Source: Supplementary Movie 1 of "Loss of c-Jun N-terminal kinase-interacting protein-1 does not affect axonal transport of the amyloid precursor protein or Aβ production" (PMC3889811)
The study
The authors use siRNA to knock down the scaffolding protein JIP1 in cultured rat cortical neurons (from embryonic day 18 embryos) and test whether JIP1 has a role in the axonal transport and processing of the amyloid precursor protein (APP).

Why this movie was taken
It is one of the live recordings of EGFP-tagged APP in axons of siRNA-treated neurons. Neurons received siRNA at day 4 in culture, APP-EGFP plasmid at day 7, and were imaged at day 8 at 37°C; cells with low expression were chosen. The file has no caption or label, so the treatment is unsure: probably control siRNA as the first movie, but possibly JIP1 siRNA. Single greyscale panel of one axon; bright signal is APP-EGFP. Widefield fluorescence, 100× objective, one frame per second for 2 min (121 frames). No scale bar; which end lies towards the cell body is not stated.

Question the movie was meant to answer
Does APP-EGFP signal move along the axon under this treatment and, if so, in which directions, how fast and how often?

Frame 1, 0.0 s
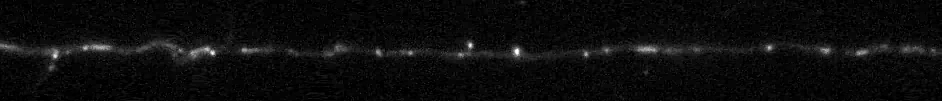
This axon of a rat cortical neuron carries APP-EGFP, a transmembrane protein that cannot diffuse freely through the cytoplasm and so travels the length of the axon in membrane carriers. From other work, APP leaves the Golgi in vesicles and tubules that kinesin-1 pulls toward the axon tip, along microtubules whose plus ends point outward; dynein brings endocytic and degradative carriers back. JIP1 binds APP's cytoplasmic tail and kinesin-1, and also contacts the dynein activator dynactin, so its loss could change how often carriers start, how long they run and which way they go. The movie tests this by following the cargo itself, although here the siRNA is uncertain and the cell body's direction is unknown.

At this moment APP is unevenly distributed among discrete compartments: compact bright spots, several elongated stretches, and a faint signal linking them along the shaft. The spots are probably single carriers, clusters or stationary endosomes. The stretches, including the one in the close-up, could be tubular carriers, several unresolved vesicles, APP-rich swellings, or cargo smeared by movement during the exposure. A short labelled side process near one end may be a branch or a crossing neurite. One frame cannot separate moving from parked cargo.

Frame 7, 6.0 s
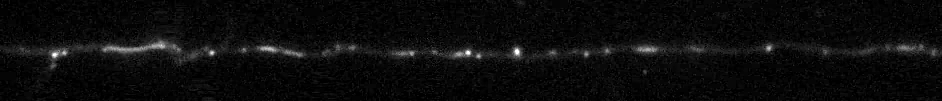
Motors are hauling APP along this axon, with the clearest cargoes all going the same way: from the end with the side process toward the opposite end. One long APP-rich carrier enters beside that process, passes it, and reaches the bend by 5–6 s, where it seems to slow. Ahead of it, at least two shorter carriers pass the bend and run on down the shaft, the nearer one following the bend's curve, as expected for cargo on microtubules.

This settles part of the earlier uncertainty: these stretches are mobile cargo, not fixed swellings. The long one extends over about twice the distance it covers between frames, so smear alone cannot explain it; it is a tubule or a tight train of vesicles.

The steady one-way runs suggest kinesin-1 pulling outward, but dynein is possible while polarity is unknown. Several compact spots and one mid-axon stretch hold still while cargo moves nearby, probably parked carriers or endosomes. I see no convincing opposite run yet.

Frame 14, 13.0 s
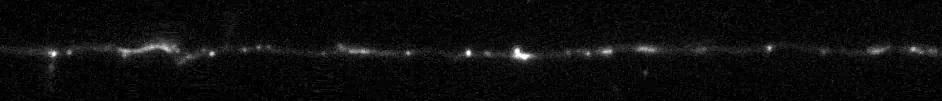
Motors keep driving APP carriers away from the side process, but neighbouring carriers behave very differently. The two short carriers beyond the bend meet at 7 s and separate by 8 s. The rear one had been closing at about twice its neighbour's pace, so the leading piece is most likely the faster carrier having overtaken, not half of a divided tubule. It runs on almost steadily, reaching the brightest parked spot by 13 s, while the overtaken one slows and stops by about 11 s. Overtaking suggests different motor teams and perhaps separate microtubules. Farther on, a small compartment that had rested beside the next bright spot since 2 s is gone at 8 s; it probably reappears at the brightest parked spot, pauses there until about 10 s and continues past it.

The long carrier has stalled at the bend: its front barely advances while its rear edge creeps forward, so it shortens slightly, by about a tenth. Crowding, microtubule ends or loss of motor engagement could each explain the stall.

Near the far end, a short stretch shifts back the other way from about 10 to 13 s, the first likely opposite run, though nearby cargo makes its identity uncertain. If real, both motor directions are active here.

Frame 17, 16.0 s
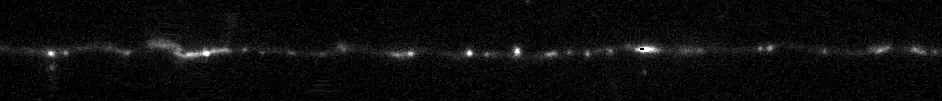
The stalled APP carriers regain productive motor engagement, so the earlier stops were pauses. The long carrier restarts at 14 s and threads around the bend, its front reaching a parked spot by about 15 s and passing it by 16 s. Dimmer APP stays on the upstream side of the bend, probably its trailing part or membrane already parked there. The trailing piece of the earlier pair also resumes, creeping up to the next spot and leaving faint APP where it had paused.

The leading piece runs through the brightest parked spot without stopping, covering nearly equal distances each second, roughly twice the long carrier's pace, until it overlaps the stationary mid-axon stretch at 16 s. That peak has a saturation artefact and probably reflects summed signal; fusion cannot be inferred. The parked spot remains, so it is separate cargo and no absolute roadblock. A small carrier just beyond it moves slowly the same way, perhaps a piece shed by the runner. No clear opposite run appears.

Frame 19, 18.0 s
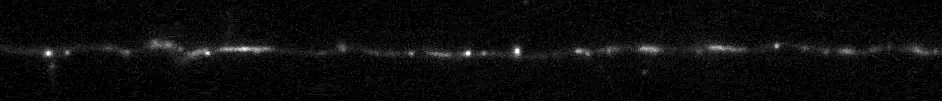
Three APP carriers go past parked cargo without taking it along, so motors keep their grip where membranes crowd the axon. The long carrier speeds up between 17 and 18 s and draws its rear clear of the parked spot beyond the bend. That spot stays behind, along with dim APP on both sides of the bend, either membrane shed from its tail or separate resting cargo. The slower trailing carrier similarly slips off the next spot.

The fast runner probably emerges beyond the mid-axon stretch: by 18 s an elongated carrier lies where its earlier pace predicts, and the stretch remains, dimmer than the 16 s peak. This favours passing over fusion, although a faint carrier already ahead blurs the identity.

Near the far end, an elongated carrier appears to shift back toward the side process, slowly and then faster. This strengthens the case for opposing motor activity, though a neighbouring spot could confuse the match.

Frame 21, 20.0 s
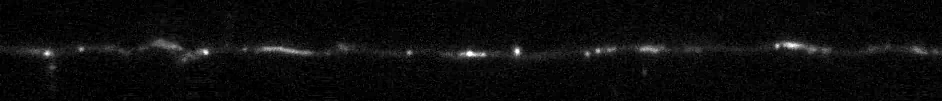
Carriers driven in opposite directions appear to meet on the same stretch of axon, so plus-end and minus-end motors are probably both at work on APP cargo. The fast runner keeps its pace away from the side process, reaching a parked spot at 19 s and clearing it by 20 s; its steady steps support it being the runner that passed the mid-axon stretch. The far-end carrier again shifts toward it. By 20 s their signals overlap just beyond that spot in one brighter stretch. This is the best evidence yet for an opposite run, but superposition is likelier than fusion, and only their separation will tell.

Upstream, the long carrier advances at about half the runner's pace and keeps its length, as a tubule or tight train would, leaving a faint spot behind. The slower trailing carrier reaches the next bright parked spot and extends past it. A small carrier near the side process only creeps the same way, so motor output differs widely between cargoes.

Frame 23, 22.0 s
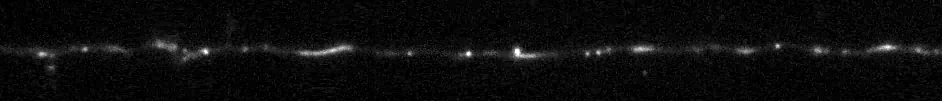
Two APP carriers pulled by opposing motor activity pass and separate, which supports superposition, not lasting fusion, as the cause of the overlap at 20 s: bidirectional transport is real here. By 21 s the bright stretch splits. The fast runner continues away from the side process at its earlier pace, while the other carrier heads back across the parked spot and is clear of it by 22 s, leaving the spot behind. Each largely keeps its approach direction and speed, the returning one at a little over half the runner's pace, so a collision and mutual reversal is less likely. They probably use different microtubules or lanes.

The encounter wasn't entirely clean: a compact APP spot, brighter than the parked cargo there before, remains where they met at 21 s and creeps in the runner's direction by 22 s. It may be membrane the returning carrier lost, or a separate vesicle hidden within it.

Upstream, the slower trailing carrier leaves one bright spot, reaches the next at 21 s and extends beyond it by 22 s, now moving somewhat faster than the long carrier. That long carrier advances steadily without shortening. Without knowing axon polarity, kinesin-1 and dynein still cannot be assigned to either direction.

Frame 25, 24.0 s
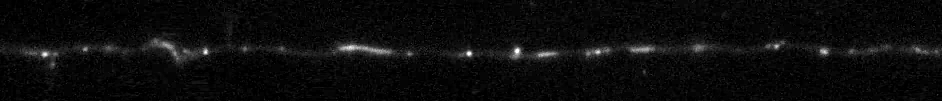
Motor output keeps diverging between APP carriers that share the same track. The fast runner holds its pace and leaves the recorded stretch of axon at about 23–24 s, having travelled most of it without a visible pause, as expected for a processive motor team. The long carrier advances at about half that rate with its length unchanged, following the axon's gentle arch as one continuous tubule or a tight train would. The slower trailing carrier draws clear of its parked spot by 23 s, but its front then nearly stops while its rear closes in, so it shortens.

The returning carrier slows too: after a large step toward the side process by 23 s, it appears as a compact spot slightly farther on at 24 s, although dim APP already lay there. At the bend, the residual APP becomes a continuous curved stretch by 24 s, perhaps parked membrane extending, but net transport is not yet evident.

In the side process, the dim compartment that had rested a short way in since the start moves back toward the junction at 24 s. That is the first hint that the process is a branch exchanging APP with this axon, not a neurite merely crossing it.

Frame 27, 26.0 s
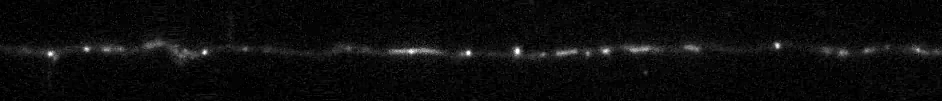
Motors keep pulling the long APP carrier away from the side process in nearly equal steps, each about half its length, and it stays continuous and close to full length. By 26 s it spans a small parked spot, which appears as a brighter point within it. Because that point holds its place while the carrier slides over it, superposition is likelier than capture. Only dim APP remains where the carrier lay at 24 s, either shed membrane or resting cargo it had masked.

The slower trailing carrier gets moving again, so its shortening was another brief slowdown; it now creeps at roughly a third of the long carrier's pace. A small spot follows it. That spot lay just upstream of the brightest parked cargo at 23 s and crossed it at 24 s, so it is probably a separate carrier passing through, not a fragment of the parked cargo. Ahead, the small carrier that set out from there at 13 s still creeps between parked spots, about a quarter as fast as the long carrier.

The returning carrier nearly stalls short of the mid-axon stretch, so its run now looks intermittent, while the spot left where it met the runner sets off the other way from 25 s. At the bend, the curved APP dims without its front advancing: the 24 s extension produced no clear onward run.

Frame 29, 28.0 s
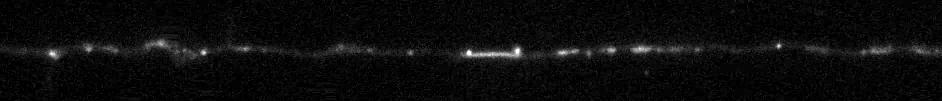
Motors carry the long APP carrier onward at its earlier pace, and its passage answers the 26 s question: the small spot it spanned is left in place by 27 s, so it was superposed, not captured. The carrier then crosses the next bright parked spot without slowing and by 28 s fills the interval up to the following one. Both spots hold position, so this continuous band is the moving carrier lying between two resting cargoes, not a tubule growing from either. Its nearly unchanged length suggests that its motors pull a coherent tubule or a tight train.

Just ahead, the slower trailing carrier has all but stalled again, so the long carrier is closing on it. The small spot behind it is no longer distinct, perhaps having joined its rear or dimmed.

At the bend, APP reaches the adjacent parked spot at 27 s, and a dim stretch appears beyond it at 28 s, possibly a piece finally leaving. Near the far end, the cargo left where the two carriers met speeds up away from the side process and elongates, still slower than the long carrier until about 28 s. A compartment that had only crept after the encounter has thus probably gained a productive motor team.

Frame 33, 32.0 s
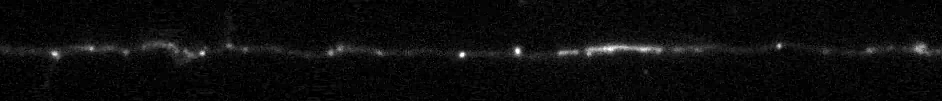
Motors carry the long APP carrier past cargo that has stalled on the same axon, so the slower trailing carrier's halt is its own and not a general block. The long carrier clears the bright parked spot by 30 s, overlaps the stalled carrier at 30–31 s, and by 32 s has left it behind, dimmer but in place. This argues against lasting fusion, though a small exchange of membrane can't be excluded. Its steps stay nearly equal, as expected for steady motor pulling, and it also slides over a small spot that doesn't move. The longer band at 32 s is probably its front meeting the stationary mid-axon stretch, not a tubule growing.

Behind it, a bright parked spot makes a short hop toward the side process between 30 and 31 s and stays there, so resting compartments can still be engaged by motors. Near the far end, the elongated carrier moves away from the side process, then slows into a compact patch. The dim stretch beyond the bend shows no clearly traceable run.

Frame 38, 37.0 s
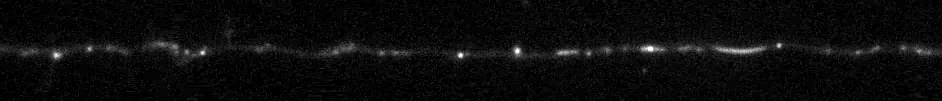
Motors carry the long APP carrier through the densest parked cargo on this axon without losing it, which settles the 32 s question: the longer band was the carrier overlapping the stationary mid-axon stretch. The overlap brightens at 33–34 s, then the carrier draws clear by 35 s and leaves the stretch in place. It advances at close to its earlier pace and by 37 s is a thin, smooth curve approaching the next parked spot. That continuous outline, following the axon's dip, favours a tubule over a train of vesicles. Dim APP behind it was mostly there before it arrived, so it needn't be shed membrane.

The trailing carrier stays stalled. Beyond the bend, a small spot sets off by 33 s and probably travels past the dim cargo downstream by 37 s, faster than the long carrier, so at least one piece there can engage motors. Near the far end, the compact patch holds until 36 s, then dims and spreads or splits at 37 s; its direction is unclear.

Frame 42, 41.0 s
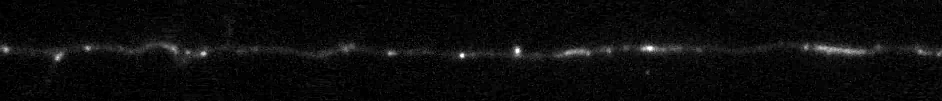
Motors set a previously parked APP compartment moving just as the long carrier passes over it, the first such spot here not simply left behind by this carrier. The carrier meets the spot at 38 s and spans it at 39 s, with the spot still in place, so overlap alone explains the brightness until then. By 40 s the spot's old position holds only faint shaft signal and a bright point lies farther on at the carrier's rear; by 41 s that point has advanced again, just behind the carrier.

A transient membrane tether or shared motors could have pulled it free, or it could have started on its own by coincidence. Its slower steps and the growing gap argue against lasting fusion. Shedding from the carrier's tail is less likely, since the original spot has gone.

Other resting cargo wakes at 41 s, which makes coincidence easier to accept. The trailing carrier, stalled for about 15 s, starts forward again and touches the next parked spot. On the far side of the mid-axon stretch, the APP lying where the returning carrier had stopped shifts the opposite way, toward that stretch. Upstream, a faint spot possibly runs away from the side process from 37 to 39 s, while the brightest parked compartments hold still.

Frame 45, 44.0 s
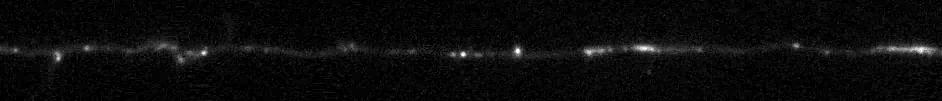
Motor activity now separates the long APP carrier from the spot that had set off behind it. The carrier continues away from the side process with little change in length and reaches the last parked spot before the end of the recorded axon by 43–44 s. The spot stops following it, then creeps back toward the side process, most clearly at 44 s. This weakens the 41 s idea of a tether: any link was brief, and opposing motors may now be engaged, although recoil or a slack microtubule could also explain so small a reversal.

Mid-axon, two carriers approach each other. The trailing carrier that had been stalled since 26 s advances onto the first of two parked spots and slows there, its rear drawn in. From the other side, the stretch that set off at 41 s slides into the stationary mid-axon stretch by 43 s, and by 44 s APP extends from that stretch's near side, as expected for opposite-directed cargo passing through.

Upstream, a compact spot leaves its place by 42 s and probably runs away from the side process as fainter cargo, nearly reaching the next bright parked spot by 44 s. At the bend, APP collects just downstream as the upstream arc dims.

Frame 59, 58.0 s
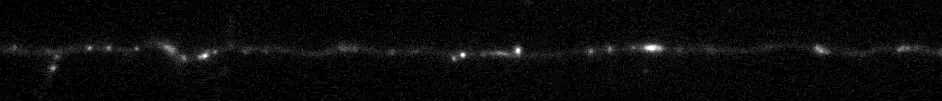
Opposing motors now carry APP through the middle of the axon. The stretch that entered the mid-axon cargo at 43–44 s comes out toward the side process at 45 s, crosses the slow forward carrier at 46–47 s and reaches the brightest parked spot at 49 s: a clear opposite run with growing steps. It pauses on the near side from 50 s and stretches toward the side process by 58 s. It set off from where the returning carrier stopped at about 27 s, so it is plausibly the same one resuming.

Motors also deliver and export cargo. The long carrier leaves the recorded axon after 46 s. The slow forward carrier uncovers the two parked spots it had overlapped and reaches the stationary stretch by 51 s. It probably stays, since that site is compact and brighter through 58 s; docking or fusion is possible, but so is stacking. A dim spot that reached the next bright parked cargo settles as its close companion. Near the far end, the spot that crept back at 44 s goes forward by 48 s and settles beside resting cargo, while small carriers run past.

Between 56 and 57 s the junction compartment jumps into the side process, leaving dim APP behind. With the 24 s movement the other way, this favours a branch over a crossing neurite.

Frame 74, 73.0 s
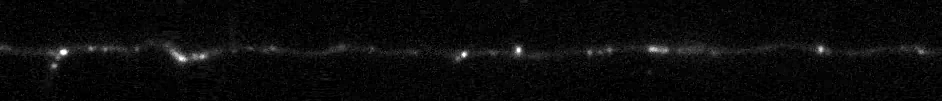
Opposing motor activity produces another long, clear run. The APP stretch that had paused beside the brightest parked spot sets off toward the side process, crosses the next parked pair by 60 s and keeps going to 66 s, with mostly fast steps. It rests there until about 69 s, then runs again and nears the bend at 71–72 s, where bright cargo hides it. If it is the carrier that first came back from the far end, one cargo has crossed most of the recorded axon in three legs separated by long pauses, as expected if its motor team repeatedly disengages and restarts.

Forward supply continues. A dim carrier enters at 63 s, passes the junction at about 66 s and reaches the bend by 71–73 s, so the brighter bend at 73 s probably holds both forward and returning cargo. A much brighter carrier enters at 69 s and by 73 s is a compact spot just past the junction, its steps shrinking. Both stay on the main shaft, while the compartments in the side process remain parked.

The stationary mid-axon site loses its compactness from 63 s, extends away from the side process and splits by 70 s. This weakens the case for lasting fusion there: stacked carriers are probably drifting apart again.

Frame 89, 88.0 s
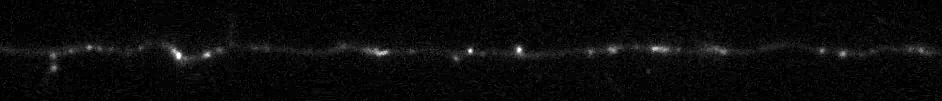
Motors re-engage the bright APP carrier that had slowed past the junction, so that was a pause. It runs fastest from 75 to 78 s and passes two parked spots without taking them, halts just before the bend at 80–82 s, steps into it at 83 s and barely moves from 85 to 88 s. The bend where the long carrier stalled may hinder transport through crowding, curvature or microtubule ends.

Yet passage depends on the carrier. A dimmer one enters behind the bright carrier at 74 s, overtakes it by 76 s, crosses the bend by 80 s with little slowing and runs on. Separate lanes or a stronger motor team could explain this. The bend's own bright APP from 73 s also stretches downstream at 76 s and moves off ahead, as arriving forward cargo would. The two dim carriers overlap at 86 s and by 88 s are well on their way to the brightest parked pair.

Motor direction also alternates on single cargoes. Near the far end, a piece pulls off a bright spot toward the side process by 78 s, streaks back at 80 s and creeps past the remaining spot; a different small carrier can't be excluded. Short of the mid-axon stretch, a small carrier advances until 77 s, then retreats until about 83 s. At 77 s one of the bright pair hops back to where it was before 31 s.

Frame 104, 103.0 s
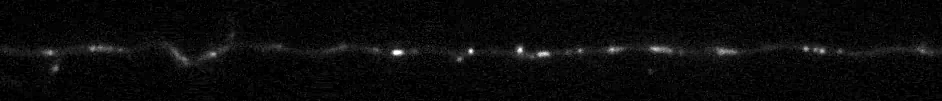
Motors pull the bright APP carrier out of the bend, so this stall too was a pause. It creeps until about 91 s, crosses the parked spot just downstream at 93 s without taking it along, then speeds up unevenly; by 100 to 103 s it covers about five times as much axon per second as when leaving the bend. It was already compact before it arrived, so a short carrier can stall there as the long one did. Recruited motors or release from a tether could explain the acceleration.

Two dimmer carriers ahead, overlapping until about 91 s, draw apart and travel in file. The rear one holds still until 94 s, pauses again beside the first of the bright parked pair at 98 to 100 s, then clears the second by 103 s, leaving both spots in place. The front one nears the mid-axon stretch.

At the junction, the compartment at the mouth of the side process moves out onto the main shaft and slips upstream from 90 to 94 s, then creeps back from 101 s. This favours a continuous branch that exchanges APP, with either motor direction able to engage one compartment.

Near the far end, a parked spot shifts toward the side process from 100 s, and small spots spread that way by 103 s, suggesting opposing motors, though their identities are uncertain.

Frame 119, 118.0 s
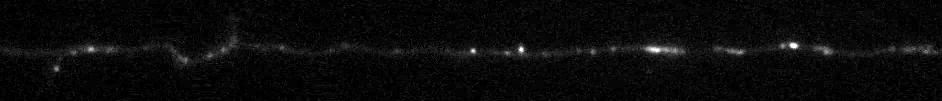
Motors take the bright APP carrier from the bend nearly to the far end in its longest sustained run, with uneven speed. It passes the bright parked pair by 108 s and goes fastest up to 110 s, roughly twice its pace before the pair. It then slows while crossing the stationary mid-axon stretch around 113 s and re-emerges compact by 116 s. The pair's two bright spots and the stretch stay behind, so summed signal again explains the peaks better than fusion.

A dimmer carrier shows how fast this axon can move APP. It crosses the bend at 106–108 s without stalling, then runs on at about twice the bright carrier's closing pace, past both spots of the pair to the mid-axon stretch by 118 s. The bend is therefore no fixed barrier. As it passes, a small spot sets off from the first of the pair at 114–115 s and follows slowly; it may be the faint companion, which had closed up to that spot by 112 s.

The small far-end spot creeps toward the side process until about 112 s, then halts, which strengthens the opposite run suspected at 103 s. A dimmer carrier and then the bright one pass it by 118 s. The junction compartment, back from its trip upstream, now moves away along the main shaft from 110 s, while the deeper one in the side process stays parked.

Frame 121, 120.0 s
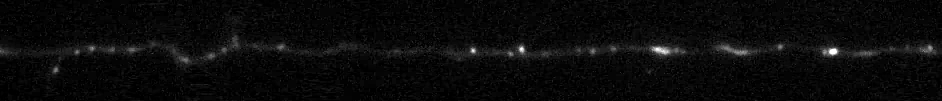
Motors are still carrying the bright APP carrier when the recording ends: it covers nearly equal distances each second and by 120 s has crossed a parked spot, leaving it behind. The dimmer carrier ahead, which had been masking that spot at 118 s, draws clear of it by 119 s and keeps a similar gap. Two carriers in file at matched speed may share a track, though nothing shows they are linked. The small spot that had run the opposite way stays halted.

Near the junction, brightness passes from one resting spot to the next and then to a new position at 120 s, probably a small carrier moving at about the bright one's pace. Signal at the upstream edge may be another arriving.

Over two minutes, APP moved both ways, with most clear runs away from the side process and repeated pauses. If that is anterograde, kinesin-1 probably dominates, but unknown polarity and siRNA leave JIP1's role untested here.

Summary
APP is a membrane protein, so it travels this rat cortical axon in carriers pulled along microtubules; from other work, kinesin-1 drives outward runs and dynein inward ones. From 0 to 24 s several carriers ran away from the side process; a fast one overtook a slower one and crossed most of the axon without a visible pause. A long carrier stalled at the bend until 14 s, then moved steadily at about two-thirds of that pace and left after 46 s. Opposite runs came in three legs: from the far end to just short of the mid-axon stretch (about 9–27 s, passing the fast runner at 20–21 s), onward from there to the brightest parked spot (40–50 s), and on to near the bend (58–71 s). They are plausibly one carrier with long pauses. A bright carrier entered at 69 s, halted or crept around the bend from 80 to 91 s, then ran nearly to the far end by 120 s. Dimmer carriers crossed the bend with little slowing at 77–80 s and 106–108 s. Most parked compartments stayed put as carriers passed, so overlap usually explains the bright peaks, but some later moved.

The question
Partly answered. APP-EGFP clearly moves. Roughly fifteen traceable runs go away from the side process, spread over the whole recording. Opposite runs are fewer: the three long legs above, plus short shifts near the far end, the mid-axon stretch and the junction. Forward pace ranges about sevenfold between carriers, from a slow creep to the fast dim carrier of 106–118 s, and about fivefold within the bright carrier (90–103 s), with repeated pauses. Absolute speed needs a scale bar, and crossing carriers make the counts approximate. In rat cortical neurons, APP-EGFP movement is mostly anterograde, averaging about 1.6 µm/s outward and 0.8 µm/s inward [PMC6896704], so the predominant direction here is plausibly anterograde, but polarity is unstated. The study's other movie shows the same predominant direction with busier traffic. With one axon in each and treatments unlabelled, that difference cannot be assigned to JIP1; active transport does not prove this treatment was control.

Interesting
First, the bend held some carriers and not others: the long carrier (6–14 s) and the bright one (80–91 s) stalled, while a dim carrier overtook the bright one at 76 s and crossed. A fixed barrier is unlikely; separate microtubules or different motor teams fit better, cause unknown. Imaging labelled microtubules or EB3 comets alongside APP would test this.

Second, a parked compartment set off as the long carrier passed (39–41 s), then crept back by 44 s. A brief tether or shared motors could explain it, but two other resting cargoes also started at 41 s, so coincidence is quite possible; my confidence is low. Two-colour cargo imaging and comparing departure rates after passages with random times would help.

Third, APP moved out of the side process at 24 s, into it at 56–57 s, and from its mouth onto the main shaft at 90–94 s. This favours a branch that exchanges and holds APP, with fairly high confidence. A membrane or cytosolic fill would confirm continuity; photoactivating APP at the junction would show routing, and endosome or lysosome markers would identify the parked compartments.

